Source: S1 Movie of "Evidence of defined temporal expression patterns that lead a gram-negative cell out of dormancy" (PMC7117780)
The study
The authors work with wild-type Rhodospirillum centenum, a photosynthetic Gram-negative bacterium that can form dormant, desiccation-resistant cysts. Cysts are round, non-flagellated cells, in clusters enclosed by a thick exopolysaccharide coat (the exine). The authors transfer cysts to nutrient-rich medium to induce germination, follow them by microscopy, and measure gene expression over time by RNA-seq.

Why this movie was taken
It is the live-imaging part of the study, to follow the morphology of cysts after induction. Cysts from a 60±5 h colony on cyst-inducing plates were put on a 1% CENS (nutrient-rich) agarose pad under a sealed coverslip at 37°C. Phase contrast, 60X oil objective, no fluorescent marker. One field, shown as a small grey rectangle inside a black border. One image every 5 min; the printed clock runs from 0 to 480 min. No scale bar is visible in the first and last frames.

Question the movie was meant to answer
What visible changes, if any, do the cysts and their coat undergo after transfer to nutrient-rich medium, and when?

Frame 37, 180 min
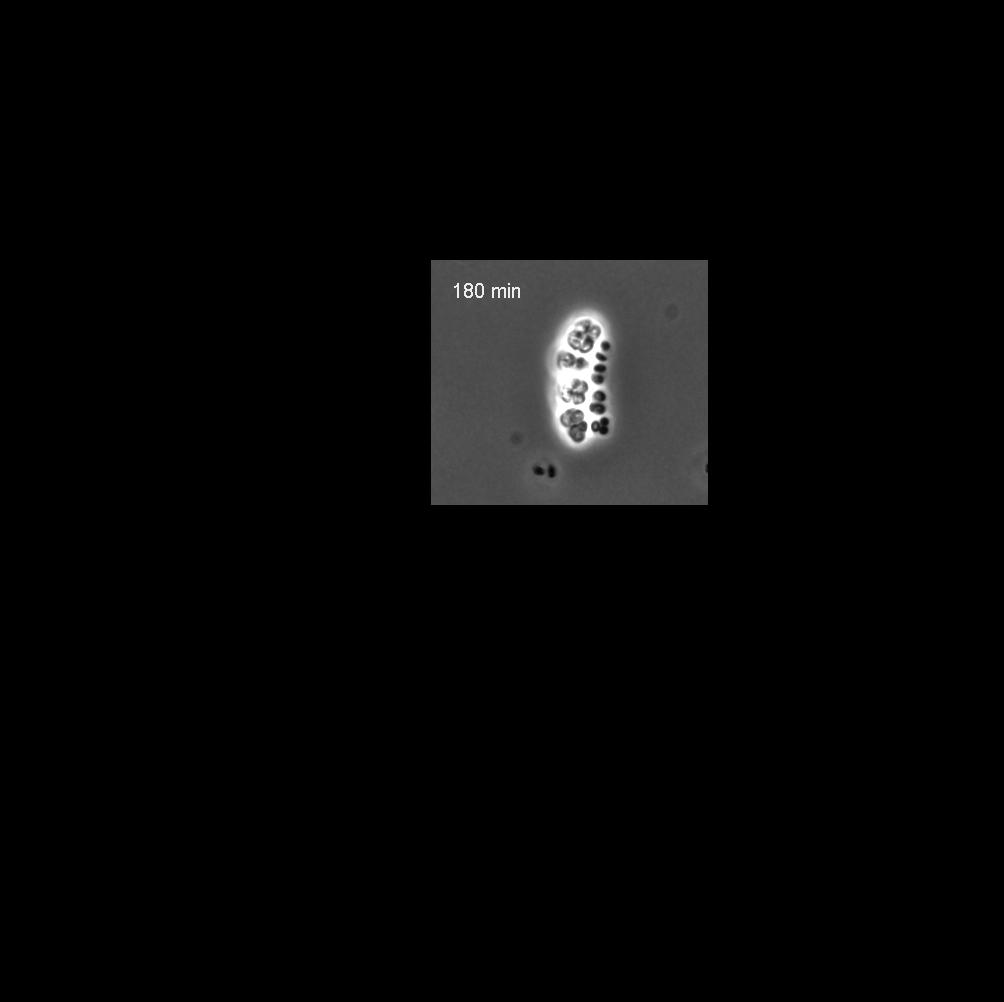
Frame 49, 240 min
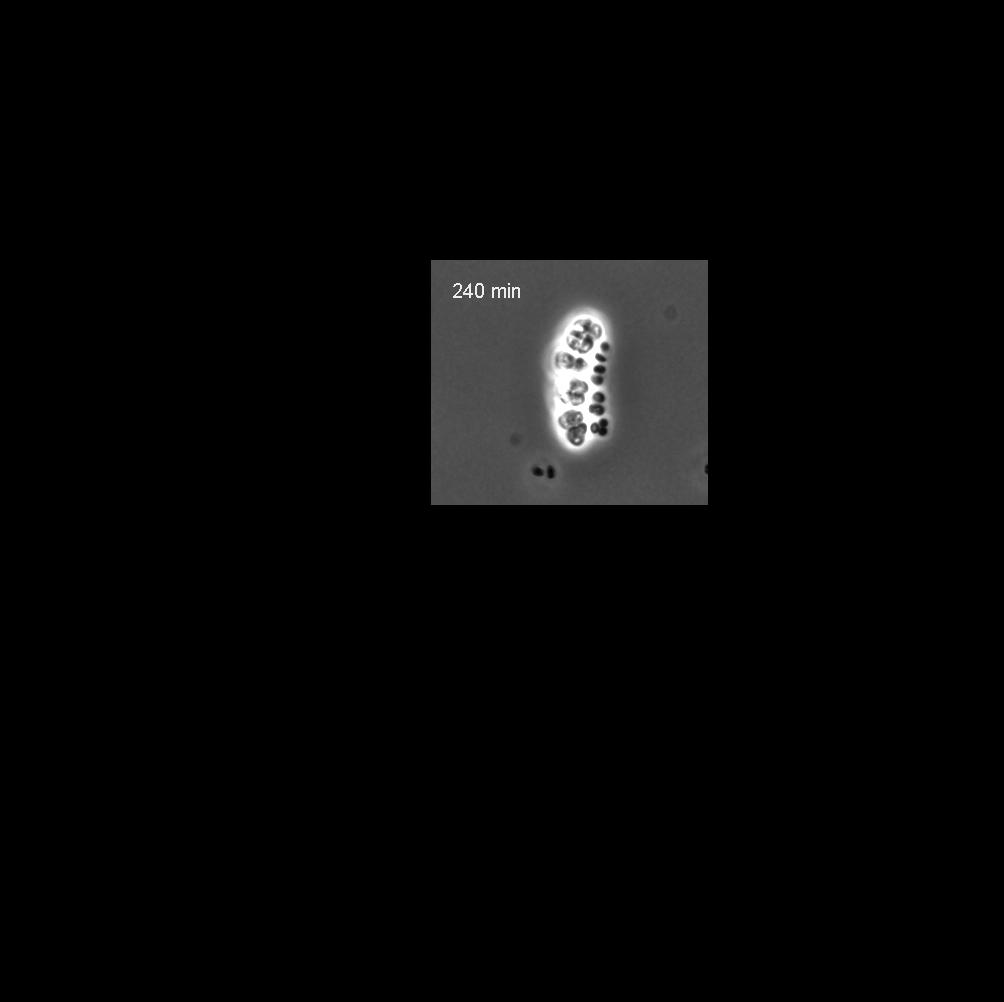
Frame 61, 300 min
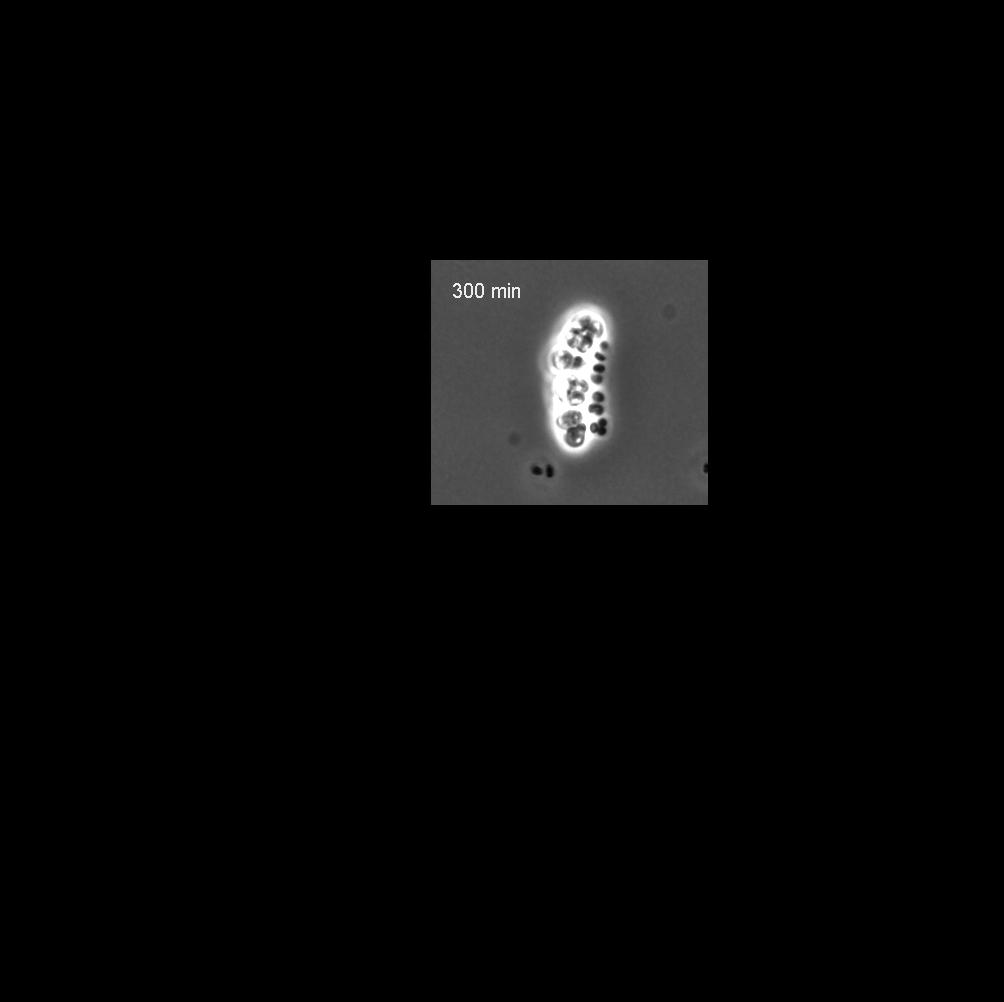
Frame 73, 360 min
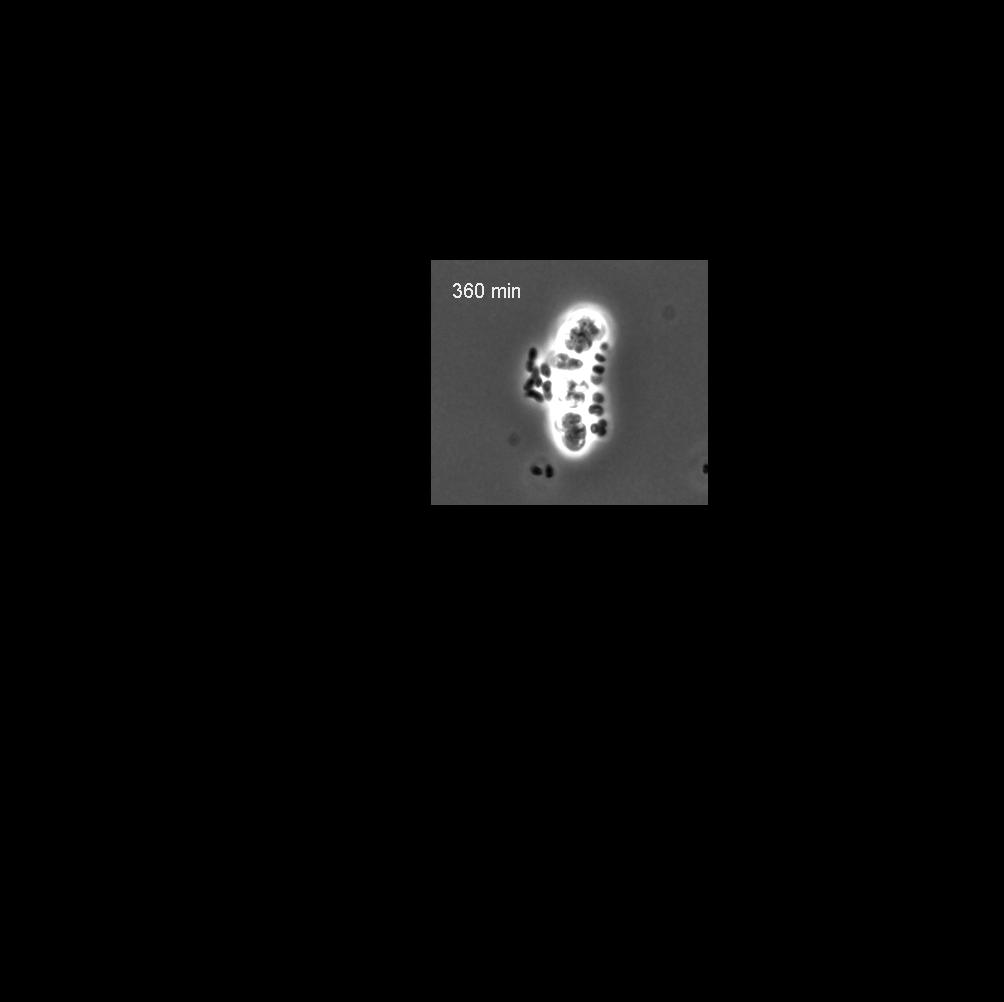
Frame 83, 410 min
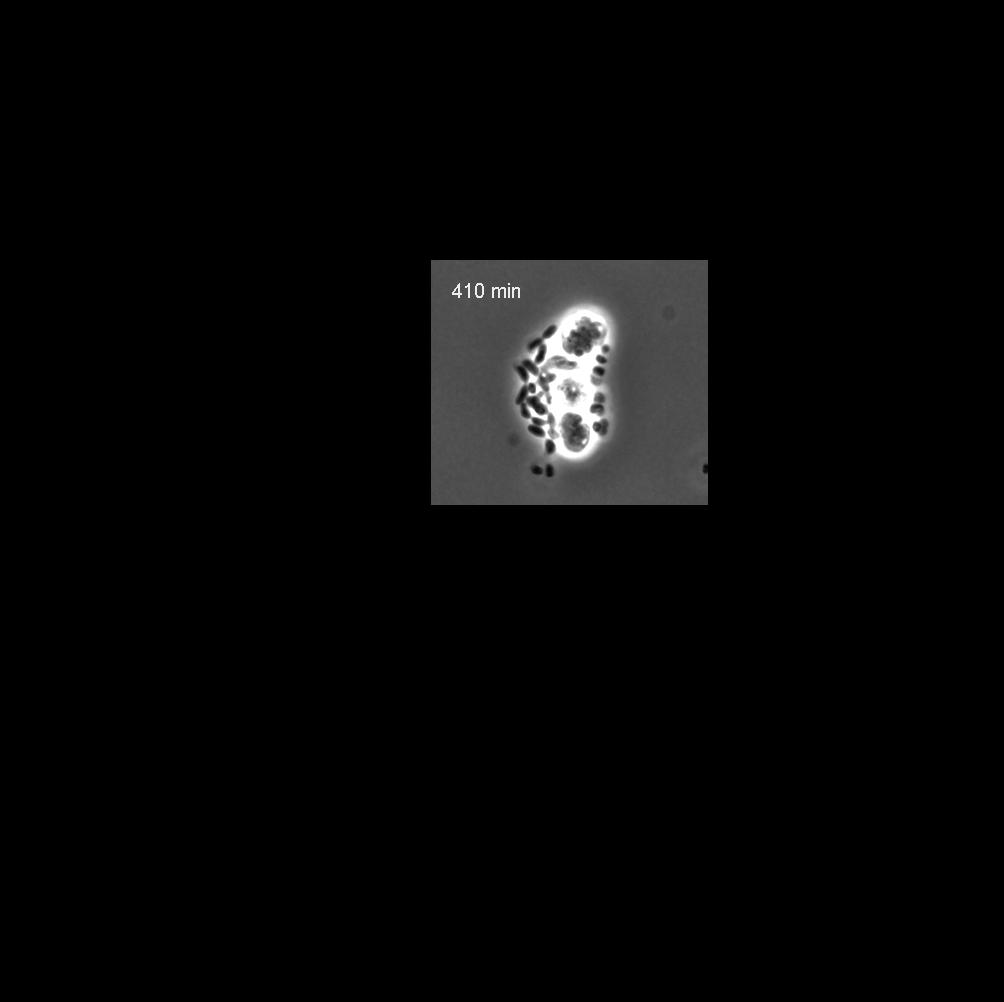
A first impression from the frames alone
Cysts appear to resume division inside the intact coat, so escape follows proliferation. Seen: each large group starts as about two to five rounded cells. They swell for hours inside a closed bright margin and resolve into bodies made of many small units (uppermost and lowest by about 355-370 min, middle by 425 min). The uppermost outline keeps growing to 480 min without opening. About eight to ten short rods lie beside the pair within five minutes of its compartment collapsing, more than one swollen cyst could yield by simple outgrowth. Established: germination is usually pictured as a dormant cell shedding its coat and then growing out. Inference: here the exine acts as an expandable brood chamber, and release is a late event for a small population of cells. Stacking prevents counting, and the divisions themselves are not seen.

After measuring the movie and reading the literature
Bacterial cysts swell, then release several rods together
In one cluster of dormant bacterial cysts, cells swelled for about six hours and several rods then came out together, which fits the authors' own conclusion that cells divide inside the coat first, although no division can be seen in the movie.

Dormant cysts of this bacterium sit in packets under a thick coat. The first reader proposed that cells multiply inside the coat before they escape. The test this most needs, a count of cells inside a packet before it opens, cannot be made in this movie. The nearest substitute came out against the claim: a measure of internal grain did not become finer before opening in either packet where it could be followed, and in the lowest packet it dropped only after the rim was lost. No division was seen in any of the four large groups.

What is seen is outward change in a single cluster. The uppermost packet swells by about 22% in outline over 3.5 h while small neighbours do not. It turns bright, then dark and scalloped, and enlarges until the end with no rod seen leaving. Its gain over the last hour is 12-30%, depending on threshold, though it is still darkening, so part may be optical. The lowest packet also enlarges before it opens. Release comes in two bursts, and both give more than two rods: about nine or ten lie beside the pair at 360 min, two of them probably out earlier, and several appear beside the lowest packet from 415 min.

These bursts do not prove multiplication. The first rods lie beside saturated white and cannot be credited to the pair alone, and their dark cores cover about as much area as the pair did at the start, as far as unlike thresholds allow a comparison. The packets may already have held several cells: the paper's thin section shows many under one coat, and this species is reported to divide while forming cysts.

I put one round of division before release at about 60% and several rounds at about 30%. Bulk RNA is mixed: replication, partitioning and most wall-building genes rise, while ribonucleotide reductase falls.

The central claim is already the authors' own. They infer division before coat breakdown from cells emerging in pairs, and Fig 2 shows this same cluster. Cyanobacterial akinetes likewise divide inside a stretching envelope and release two- to four-celled germlings. What is left is small: in this cluster, 2 of 2 bursts were larger than a pair, and 1 of 4 groups was still enlarging, apparently unopened, at 480 min, where the authors describe dark remnants as empty husks. The cause of opening and the role of the coat as an expandable chamber are untested.

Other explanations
1. The packets already held the cells that come out. About 30% as the whole explanation. For: Fig 1D shows several cells under a common coat; R. centenum is reported to divide during encystment until 36-48 h; the rod area is comparable to the starting pair. Against: enlargement of the uppermost and lowest packets.
2. Optical change: bright interiors turn dark and look granular. Real (uppermost packet mean grey 165 at 270 min, 129 at 360, 81 at 480) and about 10% as the whole. Against: bursts of rods and a 12-30% late gain at every threshold.
3. The first rods came from the middle packet or from cells hidden in saturated white, not the pair. About 50%; this undermines the count per cyst, not division as such.
4. The dark lobed bodies are empty husks, as the authors describe dark remnants. About 10% for the uppermost packet, which enlarges; plausible for the pale shrinking remnant of the pair.
5. Released cells lying over or under a packet enlarge it. About 10%; none is seen crossing the uppermost rim.
Items 3-5 can hold together with the others, so the numbers do not sum to 100%.

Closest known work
Nearest: PMC7117780 (source, opened by passages and figures): the same conclusion, division before coat breakdown, from the same movie. Left over as new: only that 2 of 2 bursts gave more than two rods, and that 1 of 4 groups still enlarged unopened at 480 min. Nearest outside it: PMC8953462 (opened by passages): akinetes of a cyanobacterium make their first division inside the envelope, which stretches, ruptures and releases 2-4-celled germlings; same logic, different phylum. PMC6848086 (opened by passages): Ramlibacter cysts divide as cysts, and R. centenum divides during cyst induction; not germination. PMC8092318 (opened by passages): wild-type R. centenum cysts germinate within 6 h in another movie; no statement on internal division found. PMC6159551 (opened by passages): R. centenum cysts are grouped into multiple germinating bodies. PMC4340629 and PMC10197873 (opened by passages): nothing on division within the coat at germination found. Azotobacter originals: not opened, known only as cited in the source.

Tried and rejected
Thresholding in early frames leaked into the dim halo. The polar outline lost the true edge at f49-79 because lobes whitened, so those values were dropped. Threshold 220 leaked after f77, and the lowest packet could not be segmented after f83. Texture and blob counts failed to show finer units before opening; my first report wrongly counted the lowest packet's texture drop as support, but it follows rim loss and depends on the window position. Automated rod counts included background and were replaced by eye counts; threshold 80 for rods also took in background. The middle packet's jump from 305 to 644 px at f85-87 is bright material turning dark and was not counted as growth.

